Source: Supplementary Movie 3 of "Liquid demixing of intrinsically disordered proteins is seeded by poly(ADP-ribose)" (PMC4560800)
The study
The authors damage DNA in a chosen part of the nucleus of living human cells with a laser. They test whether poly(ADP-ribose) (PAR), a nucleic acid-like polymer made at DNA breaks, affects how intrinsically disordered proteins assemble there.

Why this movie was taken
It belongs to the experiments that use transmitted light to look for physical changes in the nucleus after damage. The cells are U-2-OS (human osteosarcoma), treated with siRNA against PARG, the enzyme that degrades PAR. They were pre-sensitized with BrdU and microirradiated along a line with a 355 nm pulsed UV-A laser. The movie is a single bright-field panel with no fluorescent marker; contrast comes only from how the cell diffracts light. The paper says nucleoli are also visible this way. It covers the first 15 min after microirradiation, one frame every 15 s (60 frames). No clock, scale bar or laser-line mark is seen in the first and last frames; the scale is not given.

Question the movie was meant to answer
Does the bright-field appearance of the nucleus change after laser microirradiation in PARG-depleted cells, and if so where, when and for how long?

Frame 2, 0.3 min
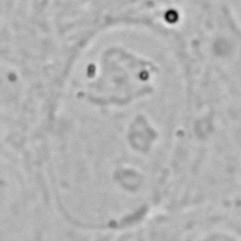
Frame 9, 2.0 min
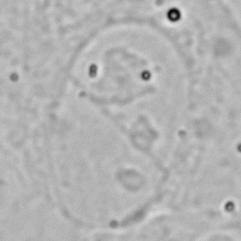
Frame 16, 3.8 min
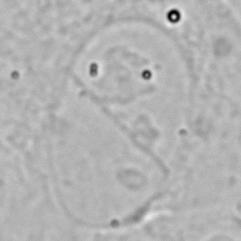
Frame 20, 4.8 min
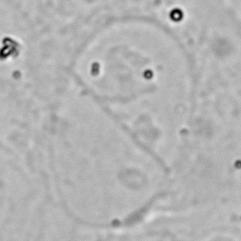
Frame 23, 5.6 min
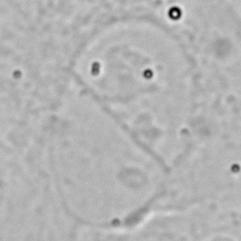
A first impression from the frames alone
The optical band builds for about 8 min and shows no decline by 15 min. Seen: there is no band at 0.0 min, a bare trace at 0.3 min and a clear band by 1.5 min. It was still strengthening between 5.6 and 7.6 min and stayed near full strength to the end. Known from other work: PAR and FUS reach UV-A damage within seconds, and FUS recruitment peaks within about 2 min. The background GFP-FUS movie, as described in the notes, shows FUS gone by about 8 min in another cell. Inference: the late band is either protein kept in place by unhydrolysed PAR, or a slower second layer such as other proteins or remodelled chromatin that outlives the first recruits. The bright-field signal may therefore report a later, more durable state than the FUS signal does.

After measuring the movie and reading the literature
Damage stripe builds for minutes, then stays
In one filmed human cell that cannot quickly remove the damage-made polymer PAR, a dark stripe forms along a laser cut in the nucleus, gains most of its darkness in about 6 minutes and is still there when the 15-minute film ends, as the authors themselves report.

The decisive test is missing: nobody followed the stripe, endogenous FUS and PAR together in one PARG-depleted cell, and this movie carries no marker. What follows is one cell in one movie.

Seen: a dark line forms along the damage track. It is not measurable in the first frame (depth 2.8, noise 2.2), passes the noise at 0.3 min and reaches about 22 grey levels by 12 min; sham lines in undamaged nucleoplasm stay at zero. Away from nucleoli and vesicles it is half-built at 2.3 min, 90% at 6.4 min and 95% at 10.7 min, and flat overall from 7.5 to 15 min. So 'builds for about 8 min' is roughly right. 'No decline' is slightly too strong: 2 of 3 clean stretches dip at the end, 5-8% for the whole line. Focus was not controlled. Raw band depth correlates with nucleolar contrast (-0.73, -0.77), mostly through changes in the first 4 min; detrended, these links are small. Focus may shape the early curve, the step at 5.8 min or the dip, but is unlikely to make the lasting band.

Untested: the cause. The first reader offered PAR-held protein or a later layer. The second leaned on a FUS movie of another cell, where FUS indeed peaks at 2.3 min and is gone by about 9.5 min. Published siPARG stills serve better. Tagged EWS is still on the track at the last frame in 6 of 6 cells (10 or 15 min), and no stripe forms in 2 of 2 PARP-inhibited or 2 of 2 FET-depleted cells. That favours PAR-held protein, about 70%. Two things count against it. EWS rises slowly in only 2 of 6 cells, being plain at 1 min in the other 4, and MDC1 climbs for 15 min in 4 of 4. A second contribution therefore stays open at about 20%. Gamma-H2AX without a stripe in the two control conditions shows that damage signalling alone does not make it.

The observation is already in the source paper. Fig. 4b is this cell; the legend calls the change persistent; the text says it developed over time, lasted longer and was reversible. Supplementary Fig. 5a marks the stripe to 30 min in another cell and not at 45, so a lack of strong decline reflects where the film ends. The nearest other paper opened, on FUS at 355 nm damage, gives fast loading of about 66 s and no optical band in the passages read. All that is added here is one cell's curve.

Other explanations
1. A slower second layer adding to or outlasting the FET proteins: about 20% (raised after opening Supp. Fig. 6b). For: in siPARG cells Tm-MDC1 climbs on the track from 1 to 15 min in 4 of 4 arrowed cells, including the 2 where EWS is already bright at 1 min. GFP-FUS in Movie 1 peaks at 2.3 min (track/nucleoplasm 5.7), reaches background by about 9.5 min and 0.78 at 15 min. Against: Movie 1 is another cell and no PARG depletion is named; gamma-H2AX forms without a stripe in siPARG+PARP inhibitor and siPARG/FET cells (1 cell each), so damage signalling alone does not make the stripe; 53BP1, a later layer, is described as lowering light diffraction; no second exponential is needed. MDC1's own optical effect is untested.

2. Focus drift making the band: about 5% for the band as a whole; perhaps 30% for part of the early shape, the step or the late dip. For: the focus-reference changes listed above. Against: sham lines flat; no band in the first frame; references mostly steady from 6 to 15 min while the band stays.

3. Direct laser or heat scar: about 5%. Against: it grows over minutes; no stripe with PARP inhibitor (2 of 2); text says none outside the nucleus; unmarked at 45 min in 1 of 1 cell.

4. Movement across the sampling line: excluded after 2 min (fitted position within about 1 px, constant width).

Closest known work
PMC4560800 (source, opened) is nearest: same finding, same cell, with controls and reversal by 45 min. Left as new: only a measured curve for this one cell.

PMC10971167 (opened): FUS-eGFP at 355 nm damage starts at about 13 s, associates over about 66 s (n = 36), then plateau and dissociation. Same laser wavelength and protein; no optical band or PARG depletion in the passages read.

PMC13502265 (opened): slow PAR clearance delays the switch from PAR scaffolds to 53BP1 condensates. Same logic; my search terms returned no bright-field or phase-contrast passage.

PMC4756852 (opened): PARG inhibition enhances PAR; only 5 of 25 cells recruit 53BP1 at 15 min. No optical time course in the passages read.

PMC9829731 (abstract opening only, not opened): nuclear viscosity and refractive-index change after DNA damage by fluorescence lifetime; different method.

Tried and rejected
Whole-line depth alone (nucleoli and vesicles raise the first value; clean stretches used instead). Two-exponential fit (collapsed to one). Focus as sole driver of the plateau (detrended correlations small, though raw ones are large). Sham lines 12-16 px away on one side were biased negative by nearby structures, so lines deeper in nucleoplasm were used. The FUS movie as a matched control (different cell and experiment). My first-draft statement that EWS shares the band's slow rise: withdrawn, it holds in 2 of 6 cells. Measuring published stills: not possible, figures are not readable by the scripts. Literature searches returned no label-free stripe time course beyond the source; open-access titles and abstracts only.

